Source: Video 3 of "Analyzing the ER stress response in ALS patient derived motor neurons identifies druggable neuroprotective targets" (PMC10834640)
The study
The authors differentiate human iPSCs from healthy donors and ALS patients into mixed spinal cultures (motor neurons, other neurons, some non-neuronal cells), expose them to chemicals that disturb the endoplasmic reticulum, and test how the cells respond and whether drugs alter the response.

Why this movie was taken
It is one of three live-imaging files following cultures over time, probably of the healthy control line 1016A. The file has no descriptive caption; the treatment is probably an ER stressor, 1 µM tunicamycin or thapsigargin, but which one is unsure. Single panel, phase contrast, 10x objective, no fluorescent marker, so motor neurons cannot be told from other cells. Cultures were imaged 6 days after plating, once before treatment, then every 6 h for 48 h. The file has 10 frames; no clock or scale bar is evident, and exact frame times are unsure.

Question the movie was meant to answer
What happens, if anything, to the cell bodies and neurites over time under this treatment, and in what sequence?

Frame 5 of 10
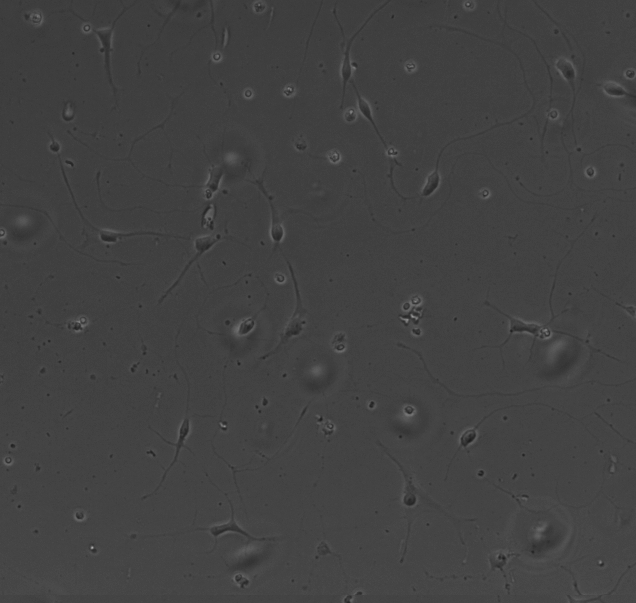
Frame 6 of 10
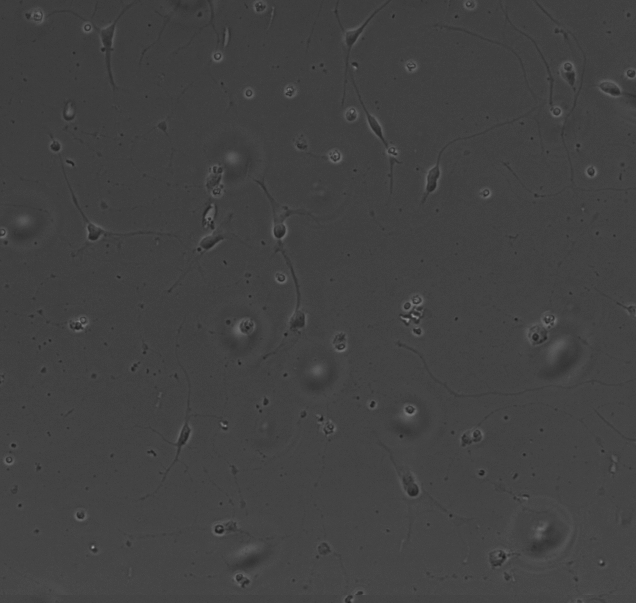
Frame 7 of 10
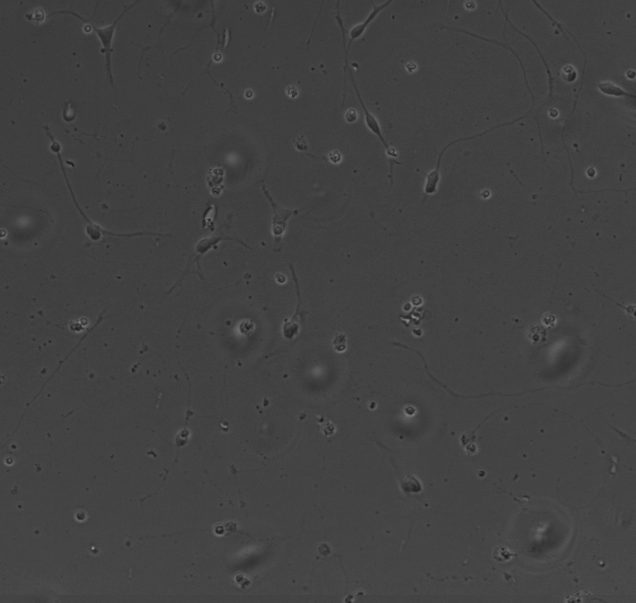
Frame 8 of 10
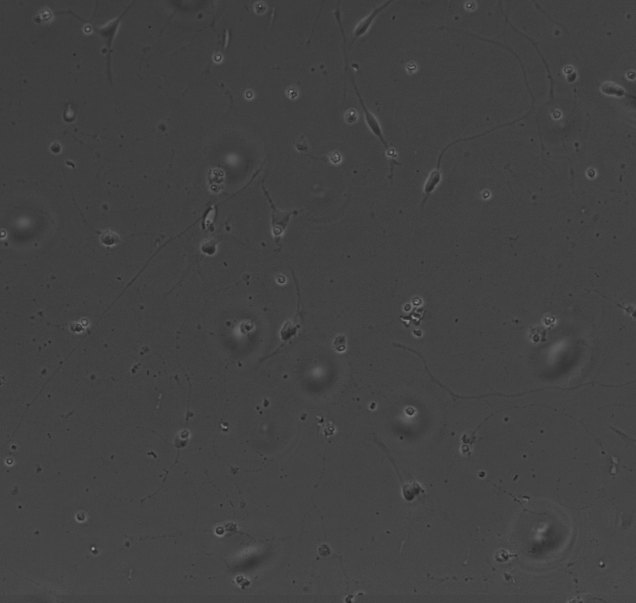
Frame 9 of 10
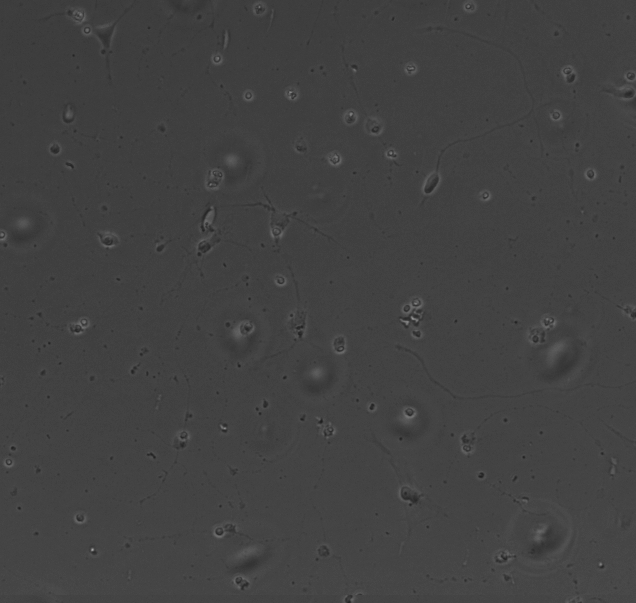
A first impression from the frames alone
Neurons joined by a neurite fail in the same interval as their partner. Seen: the central pair, bridged by a process in frame 6, is lost together in frame 7. The left bipolar neuron, whose process reaches toward the cell left of the central pair through frame 7, rounds in the same interval as that cell (frame 8). The upper-centre pair, in contact until about frame 5, is lost by frame 9, although one member may have migrated out of view rather than died. Other cells die across the whole movie, so matched timing within pairs is notable. Inference: linked cells may share a death trigger (calcium or injury signal through contact, loss of mutual trophic or adhesive support), or they may be sister cells or the same subtype with the same threshold. The sample is tiny, was noticed afterwards, and the bins are about 6 h, so chance is possible.

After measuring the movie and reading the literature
Linked neurons do not clearly die together
In this stressed culture, three pairs of touching nerve cells seemed to die at the same moment, but none of the three is shown to collapse in the same interval: one pair is two frames apart, one is one frame apart, and in the third one cell's fate is off camera.

The culture is the healthy line 1016A under 1 µM tunicamycin, imaged every 6 h. Cells die one after another from frame 3 to frame 10, and a few outlast the film or leave it. The claim is that three neurite-linked pairs are lost in matching intervals. By final collapse, none of the three is shown to be.

In the central pair the upper cell collapses in frame 7. The lower cell rounds then but stays compact with a process through frame 8 and fragments in frame 9. The bridge belongs to the lower cell and is free of the dead upper cell by frame 7. The lower cell was already irregular from frame 4.

In the left pair the bipolar cell rounds in frame 8; its partner contracts then but is lost in frames 9-10. The process touches the partner around frame 5 and ends short of it in frame 7, so they are not visibly joined just before death.

In the upper-centre pair the lower cell dies in frame 9. The upper cell is intact in frame 8 while moving toward the edge, and leaves no corpse. Its death is not seen.

I scored 21 cells. The named pairs differ in collapse by 2, 1 and (unproven) 0 frames, against 2.64 for all pairs: p=0.075, or 0.27 without the unobserved pair. Seven contacting pairs give p=0.15. A third of random pairs fall within one frame.

In the thapsigargin movie, seven contacting pairs among 27 deaths differ by 1.86 frames, against 1.87 for all pairs (p=0.56). Pooled, 2 of 14 links collapse in the same frame (p=0.19); without the pairs that prompted the claim, p=0.50.

One measurement goes the other way. Scored by first distress, links match better: p=0.001-0.007 here and 0.004 pooled. That scoring was unblinded, falls to 0.083 without the prompting pairs, and is null under thapsigargin alone (p=0.32-0.52).

The best reading is unsynchronised deaths under a shared toxin in coarse time bins. A mechanical effect, in which one collapse breaks the bridge and rounds the partner, remains possible. No cause was tested; that needs reporters, neurite cutting or lineage tracing. The figures of this experiment show bulk death and neurite loss, not pairs. Correlated death of sister cancer cells is known, as is gap-junction-dependent death in cortical culture. The finding as stated should not be pursued from this movie.

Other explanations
1. Mechanical or adhesive consequence: when one cell collapses its bridge breaks and the partner rounds, dying later (about 15%). For: U rounds and its process is free of F at the frame F dies (1 of 3 named pairs), and onset matches better than collapse. Against: U was already irregular at f4-f6, B and C were not visibly bridged at f7, and Video_2 links do not follow.
2. Shared identity (sister cells or same neuron subtype) (about 9%). For: sister apoptosis times correlate in a cancer cell line (PMC6299096, rho about 0.64) and the source finds motor neurons more sensitive. Against: no lineage or subtype marker, no excess matching in Video_2.
3. Death signal passed through contact or gap junctions (about 6%). For: precedent in injured cortical cultures (PMC4446213). Against: no signal measured, 6 h bins, linked pairs up to 3 frames apart in Video_2 and 5 here (P-Q, by collapse).
4. Local toxicity shared by near neighbours: near unlinked pairs are not more synchronous than average (2.90 versus 2.64 here, 2.05 versus 1.87 in Video_2), so unsupported.

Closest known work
Nearest opened: PMC6299096 (passages): sister HCT116 cells under cisplatin have correlated apoptosis times (rho about 0.64, 93 pairs), and unrelated cells at similar distance do not share fates to the same degree. Same: pair timing of drug-induced death. Differs: lineage known, dividing cancer cells, not neurite contact.
PMC4446213 (opened, passages): neuronal gap junction level changes death after NMDA or ischaemia-like injury; spread of death signals is discussed. Same: cultured neurons, coupled death. Differs: bulk death at 24 h, not ER stress, no pair timing.
Abstracts only: PMC3584123, whose title reports that deleting connexin36 from cones does not alter secondary cone death; PMC4193981 and PMC6072786, trans-synaptic degeneration in microfluidic networks; PMC4683324, single-cell time-lapse of ER stress apoptosis in NG108-15 cells.
Left as new: nothing established; only the untested idea that neurite-linked human neurons show ER-stress distress in the same interval.

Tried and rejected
Automatic death timing by soma patch self-correlation and texture: it detects clear collapses (M f2>3, X f3>4, O f5>6) but migration also lowers the correlation (B at f5>6), so eye scoring was used. Two montage positions (H, I) were wrong and showed background; those cells were scored from checks. The first reader's own timings give p=0.0007, rejected as circular and contradicted by the pixels for U. Sensitivity to U's onset and H's fate: a check. Pooling and exclusion of the discovery pairs: a check. Neighbour-distance effect looked for and not found. Cell G, joined to B, was not scored: its dark soma does not change over the film.

